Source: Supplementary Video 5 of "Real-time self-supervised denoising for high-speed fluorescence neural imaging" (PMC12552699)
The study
The authors present FAST, a small neural network trained on the noisy recordings themselves, and test it on calcium, voltage and volumetric recordings from mice and zebrafish.

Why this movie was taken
It is the volumetric test. Astrocytes in layer 2/3 of the somatosensory cortex of awake wild-type C57BL/6 mice were labelled by a virus with tdTomato (red, cell structure) and GCaMP6s (green, brighter when calcium rises), and filmed by two-photon microscopy. After a title card, the same recording is shown as 3D boxes, RAW on the left and FAST-processed on the right. According to the supplement, the structure channel is first and the calcium channel second. Views are maximum intensity projections of 25 planes, 2.4 µm apart. About one volume per second (stated as 1 Hz in the supplement, 1.2 Hz in the methods), played 15 times faster; a clock in seconds is printed. Scale bar 20 µm; box axes in µm.

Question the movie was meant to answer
How do the raw and processed versions of the same recording compare, in astrocyte structure and in calcium signal over time?

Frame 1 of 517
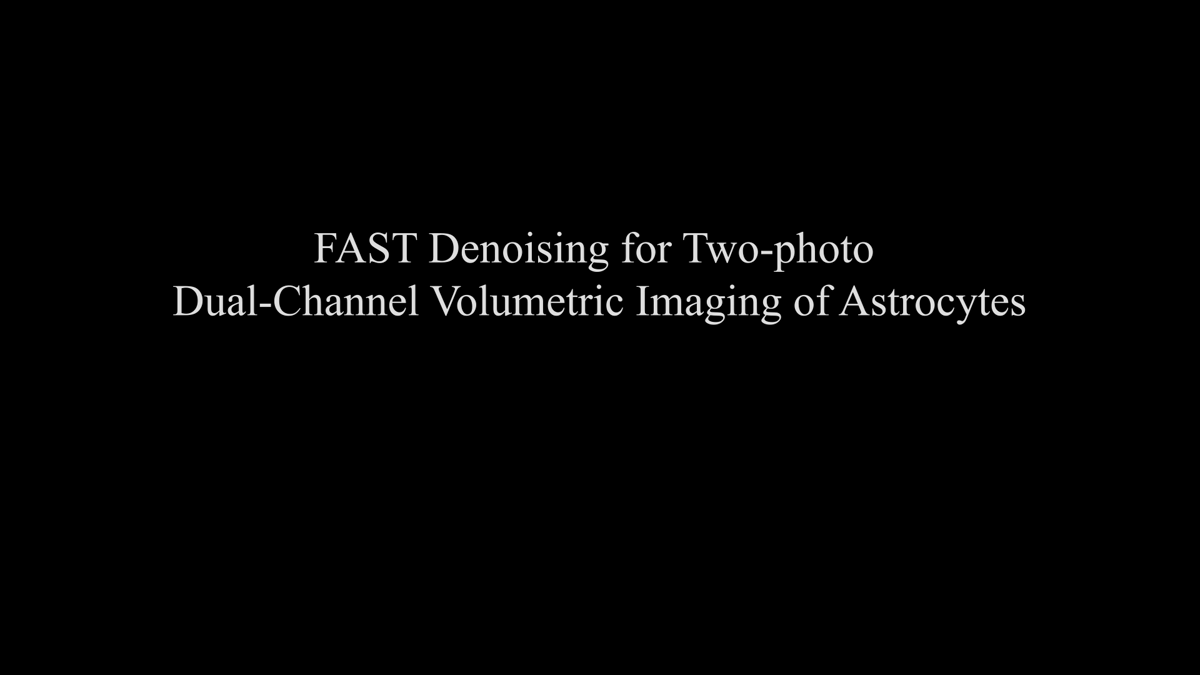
The system is the astrocyte network of layer 2/3 somatosensory cortex in an awake mouse, although this opening title card shows no cells, so their resting or active state cannot yet be judged. From other work, each protoplasmic astrocyte has a soma, a few thick branches and a dense spongework of fine processes, fills a territory that barely overlaps its neighbours', contacts many synapses and wraps vessels with endfeet. Transmitters such as noradrenaline, released with arousal or movement, act on Gq-coupled receptors; IP3 then releases calcium from the endoplasmic reticulum, largely through IP3R2 in somata and main branches. Small local events in fine processes can also draw on calcium entry across the membrane or from mitochondria. Cell-wide rises usually last seconds to tens of seconds, so about one volume per second should follow them, while the briefest local events may be missed.

Here tdTomato reports cell structure and should stay steady, while GCaMP6s brightens as it binds calcium. The 25 planes span roughly 58 µm of depth, enough to capture much of an astrocyte's territory. The comparison will test whether FAST makes thin processes and calcium changes easier to read without inventing or smoothing away signals present in the raw recording.

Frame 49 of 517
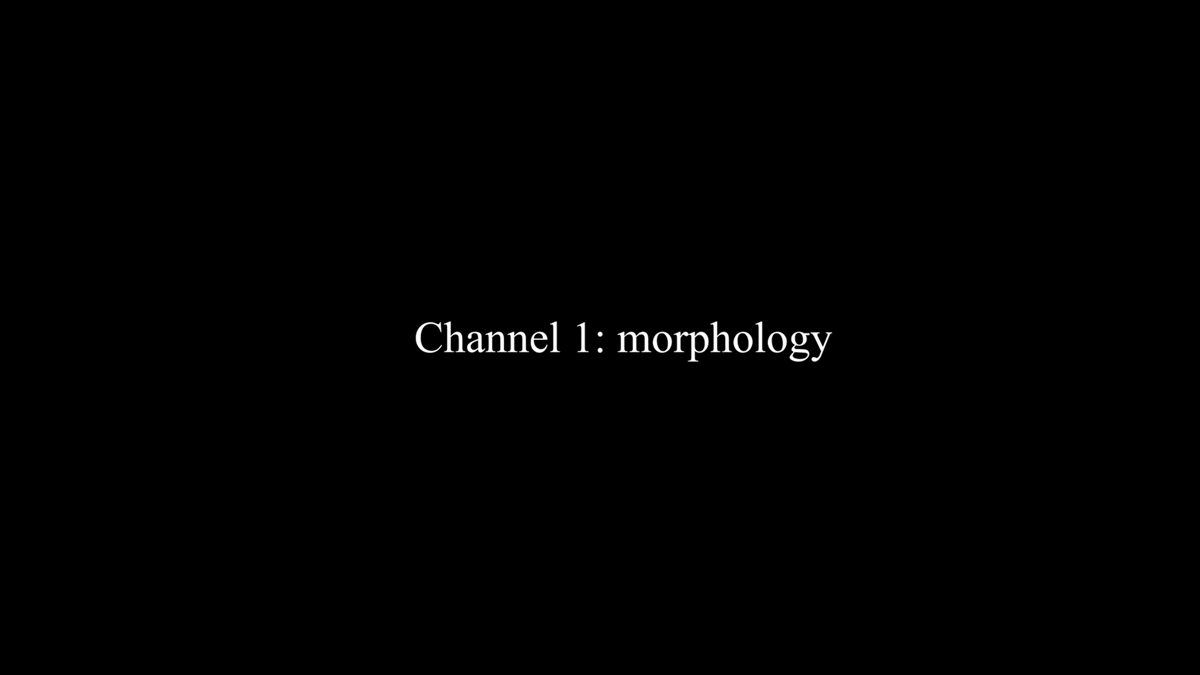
The astrocytes are still out of view, so nothing about their state changes here; this second card only announces that the first recording is the structural one, reported by tdTomato.

That sets what to expect from the cells. tdTomato does not sense calcium, and it fills the cytoplasm, so its brightness at each point follows roughly how much astrocyte volume lies there: somata and main branches should be strong, while the fine processes around synapses, many thinner than two-photon resolution, should merge into a faint haze. In other work, mature cortical astrocytes hold their main branches stable over minutes, although their finest tips can move. Any rapid flicker across whole cells in this channel would therefore probably be photon noise or brain motion in the awake mouse, which makes it a useful control before reading GCaMP6s.

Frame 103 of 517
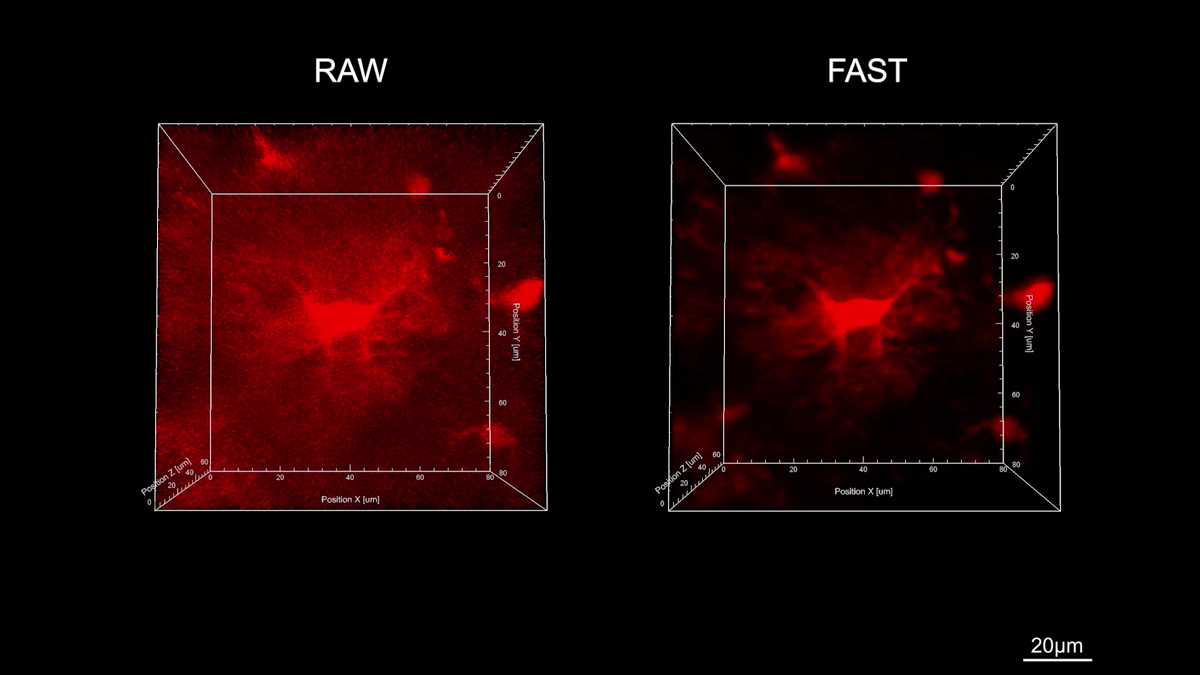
One astrocyte fills the centre of the volume, with parts of several neighbours at the edges. tdTomato shows the gradient expected of a protoplasmic astrocyte: it is strongest in the soma, about 20 µm across including the bases of the branches, and weaker along the tapering main branches. It fades into a feathery spongework that gives the cell a territory of very roughly 50 µm. That spongework is probably where most synaptic contacts lie. The longest branch runs toward small bright fragments that might be endfeet or pieces of other cells; no vessel is visible to decide.

Soma, main branches and neighbours occupy matching places in RAW and FAST, so FAST does not appear to add cells. In RAW, a grainy veil, raised by taking the maximum through 25 planes, buries the thin branches that FAST separates. Some of that veil could be real unresolved processes, so the darker gaps in FAST need not be empty tissue. One structural view cannot show stability or calcium activity.

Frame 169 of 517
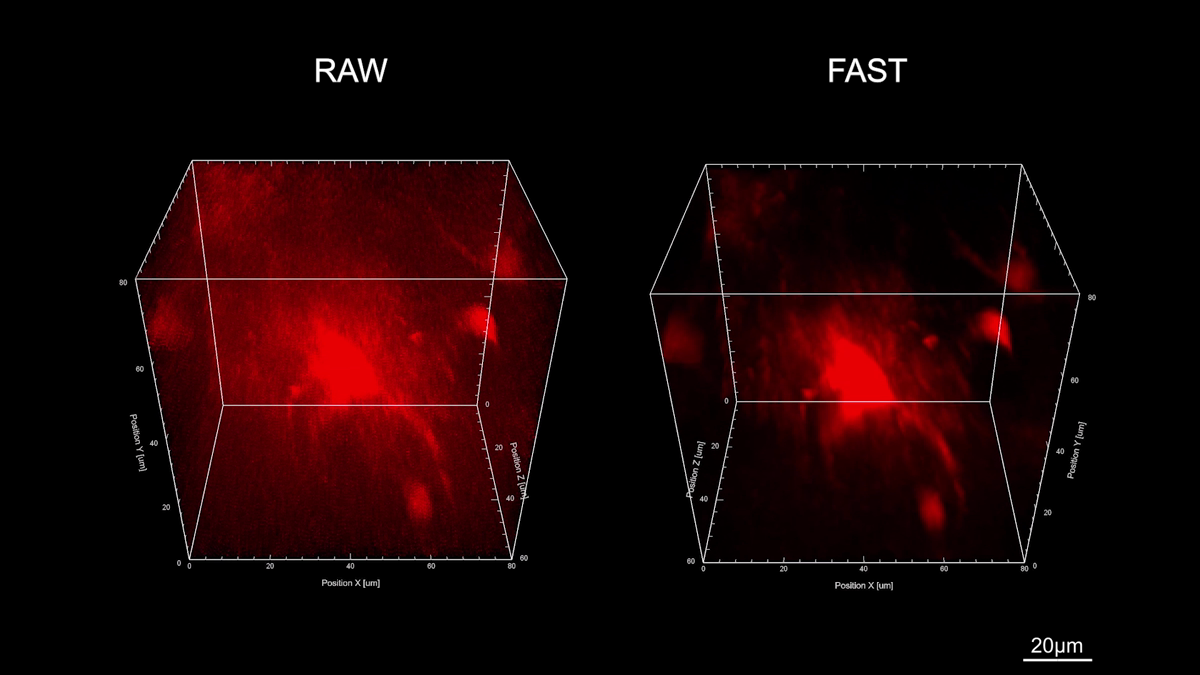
The astrocyte shows no visible change. The volume is simply being turned to show its depth, with no running clock, so the shifting outline is the same cell seen from other sides. Edge-on, tdTomato fills a soma and branch bases spanning about 40 µm in depth, against about 20 µm across from the face. Some of this is probably branches leaving along the depth axis, but two-photon axial blur also stretches it, so this is not evidence of a columnar cell. The spongework is drawn into parallel streaks along the same axis in both versions, and FAST removes grain but not this blur.

From the far side, one long process, probably the main branch noted earlier, curves toward a small separate bright body, without showing contact or an endfoot. The bright neighbour is cut flat at the volume's boundary, so its real shape is unknown. The matching depth layout further supports that FAST preserves real structure.

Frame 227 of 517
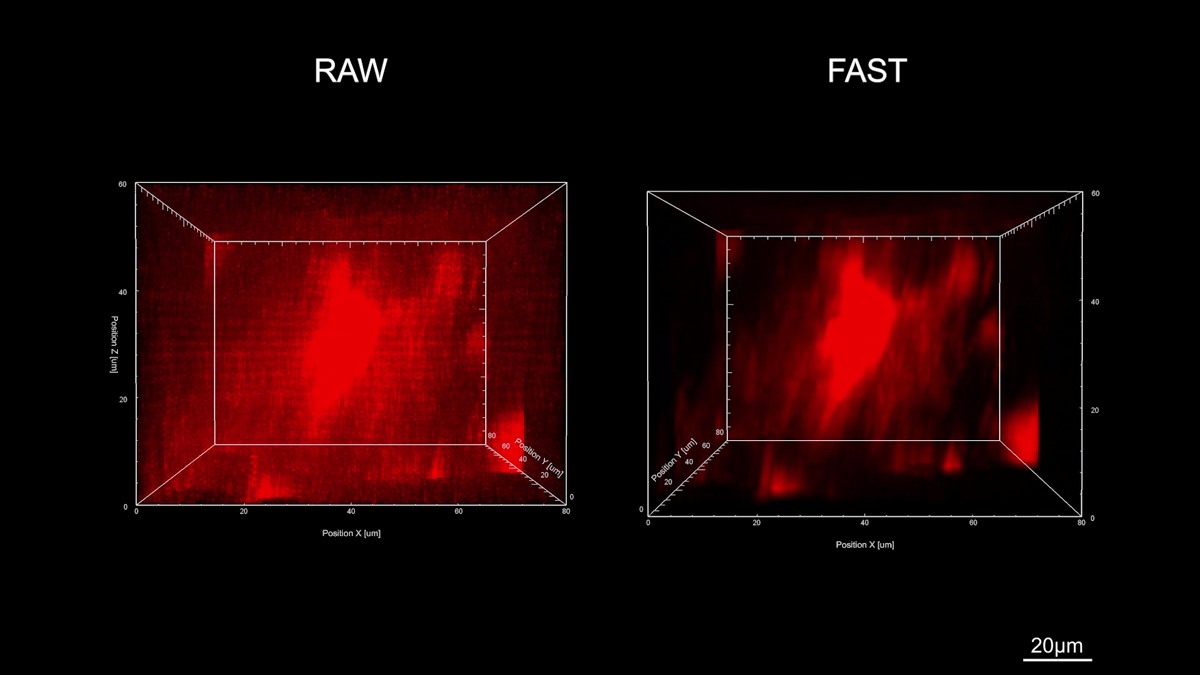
The astrocyte still shows no visible change; the volume turns through face-on to a side view, so these shapes are viewpoints of one cell. What the turn adds is depth. The small bright fragment that overlaps the end of the longest branch face-on slides away from it, and side-on it lies near one depth face of the volume, while the branch appears to run toward the other. This corrects my earlier suggestion that the branch ran toward that fragment as a possible endfoot: it is more likely a piece of another cell.

Side-on, the soma and branch bases again span roughly 40 µm, and they lean the same way as the streaks of spongework. A shared lean probably reflects axial blur or a slight shift between planes more than oriented processes. FAST suppresses the grain and banding across RAW but keeps that lean and the neighbours' depths, so it does not restore the cell's true depth shape.

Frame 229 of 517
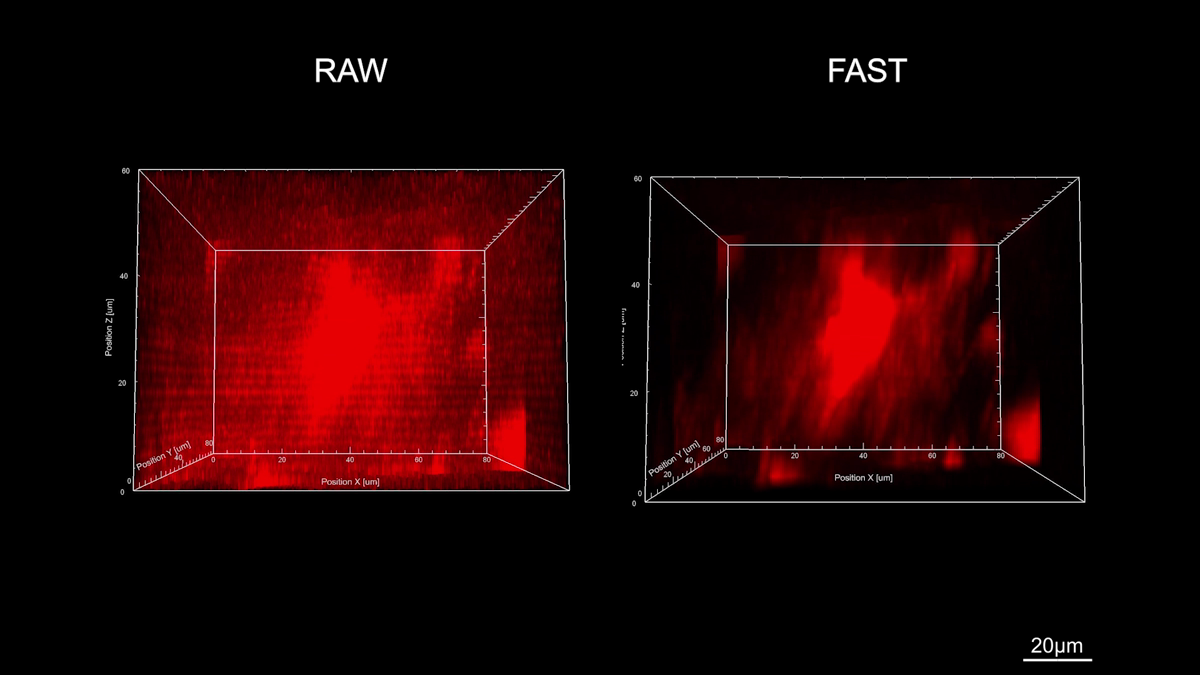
The astrocyte does not visibly change; only the viewpoint tips slightly. In RAW, the veil around the cell brightens and coarsens in one step as the view tips, then stays that way, so the soma and branch bases look wider and their edges sink into the background. This is not the cell swelling or making more tdTomato: cytoplasmic protein could not build up across the whole volume at once, and in FAST the same soma keeps its outline and brightness. The likelier cause is the way the tilted volume is drawn, with the maximum along each new line of sight picking out different noise peaks.

The bands strengthening in RAW run parallel to the imaging planes, so they probably reflect plane-by-plane sampling rather than layered processes. FAST largely lacks them but keeps the leaning spongework and the neighbours at matching depths. Apparent soma width in RAW is therefore a poor measure of astrocyte size.

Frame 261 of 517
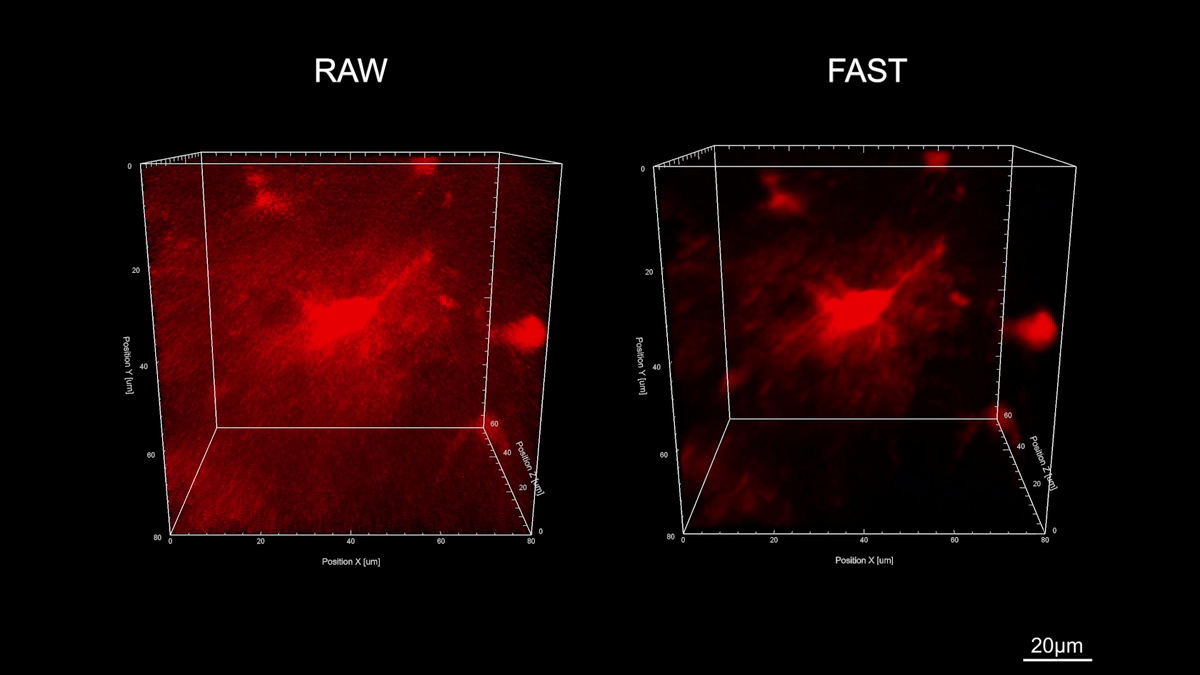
The astrocyte still shows no visible change; the volume tips from side-on back to nearly face-on. The tall soma seen edge-on shortens into a compact body, and the parallel streaks shorten into fine processes fanning out from it. This supports axial blur as a large part of the depth stretch, though branches leaving along that axis may add to it.

The turn also clarifies the longest branch. Side-on, its tip seems to run into a bright body, but the two separate steadily as the view tips, leaving the tip roughly 15–20 µm short of that body, which lies at the volume's edge. The apparent meeting was an overlap of depths, so neither an endfoot nor a cell-to-cell contact is supported here.

RAW's veil thins and its bands disappear as face-on returns, strengthening the viewpoint explanation. FAST shows the same separation, so its cleaner branch follows a process RAW also contains.

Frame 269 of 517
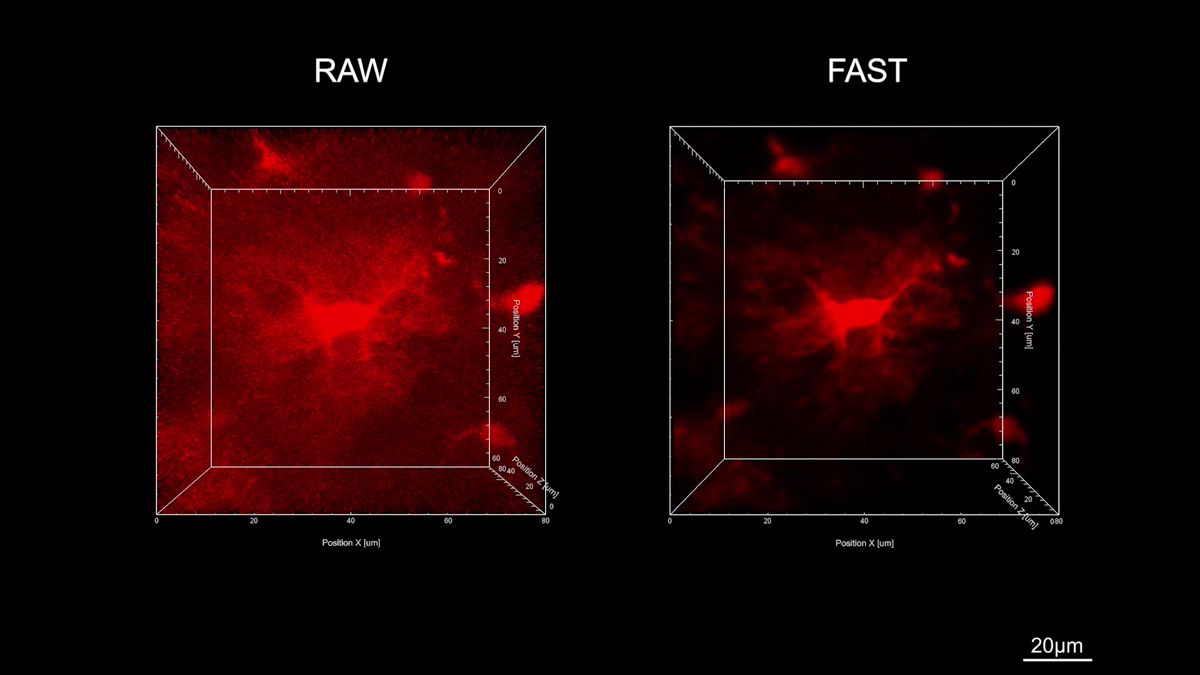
The astrocyte shows no visible change; the volume finishes tipping to face-on, the plane with least axial blur, so its branching reads most truly here. The soma is a compact, slightly angular body, roughly 15 µm wide, giving rise to several main branches. Two short ones on its lower side, blended together in the tilted view, now separate, and RAW shows the same pair under its grain. FAST is therefore clarifying real branches, though the dark gap between them probably still holds spongework too thin to resolve.

The longest branch looked thick and continuous when tilted, but face-on it dims and frays beyond its base. It has not retracted: the change follows the turn in both versions. The branch probably climbs obliquely through depth, so the tilted view stacked its blurred length into one strong line. Its far end again lies close to the small fragment, consistent with the overlap in depth noted earlier rather than contact.

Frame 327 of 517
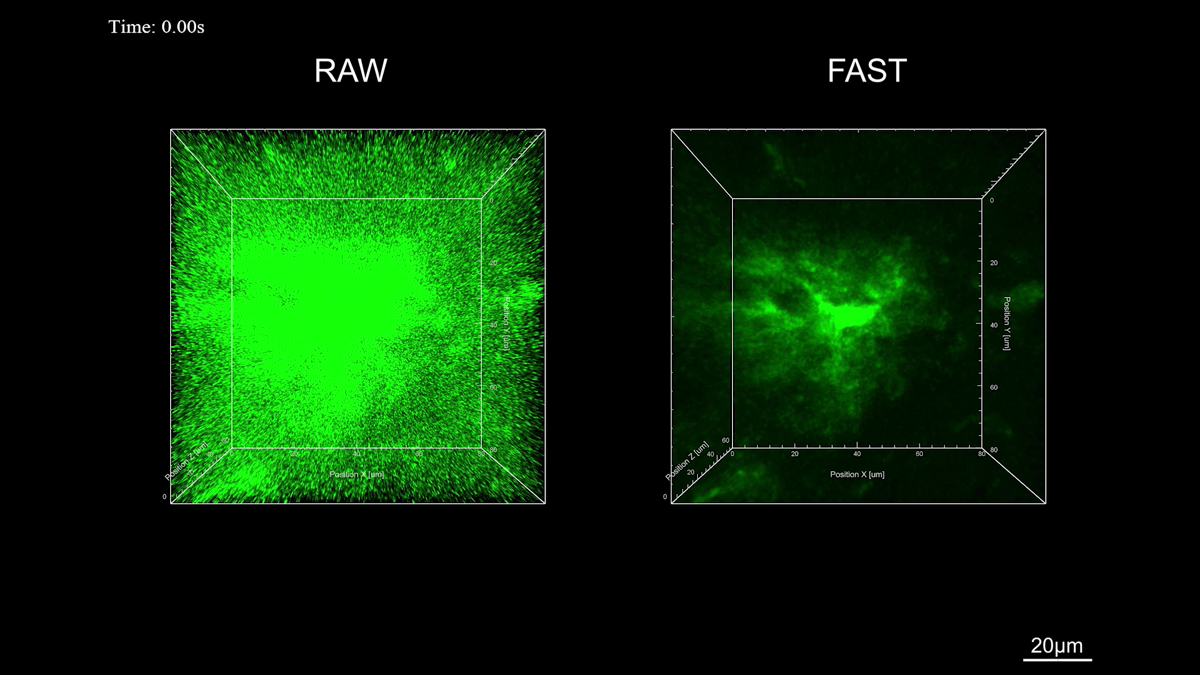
The same astrocyte is now reported by GCaMP6s, and at clock zero its soma and patches of its processes are already bright. Compared with tdTomato, the signal is less centred on the soma: strong patches lie in the processes on the side away from the longest branch, where tdTomato was only faint. This probably reflects locally raised calcium, but one moment cannot separate that from uneven indicator, so changes over time must decide. A dark oval about 10 µm across between soma and bright processes may be an unlabelled neuron or vessel the astrocyte surrounds.

The neighbour at the volume's edge, very bright with tdTomato, is dim here. It may be at low calcium or carry little GCaMP6s, since two separate viral constructs need not be expressed equally.

RAW saturates across the territory, hiding the soma, so its brightness alone cannot show whether calcium is raised cell-wide. Its overall extent agrees with FAST, but it cannot verify FAST's finer patches.

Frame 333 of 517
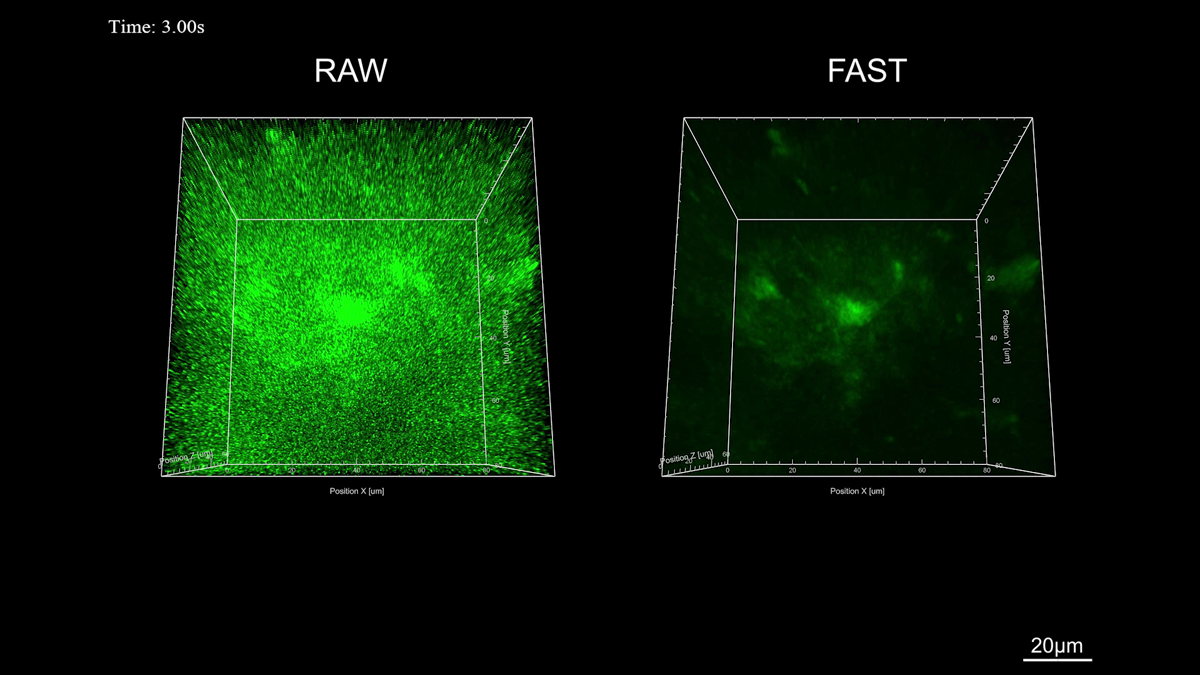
The astrocyte is coming down from a calcium rise that was already under way when the clock started. Over about 3 s, GCaMP6s dims across the soma, main branches and spongework. The soma and a few process patches stay brightest, including one small spot on a branch, so the fall is uneven. The volume is tipping too, but dimming comes in steps, one per new volume, while the neighbour at the edge barely changes. Viewpoint, bleaching or a general loss of light therefore explain it poorly.

Probably IP3-driven release has waned, and SERCA pumps are returning calcium to the endoplasmic reticulum while membrane pumps and exchangers export the rest. GCaMP6s unbinds slowly, so true calcium may have fallen faster.

RAW shows the same decline, emerging from saturation to reveal the soma and patches FAST showed, so much of its initial glow was probably widespread calcium elevation. The dark oval also appears briefly in RAW as the glare fades.

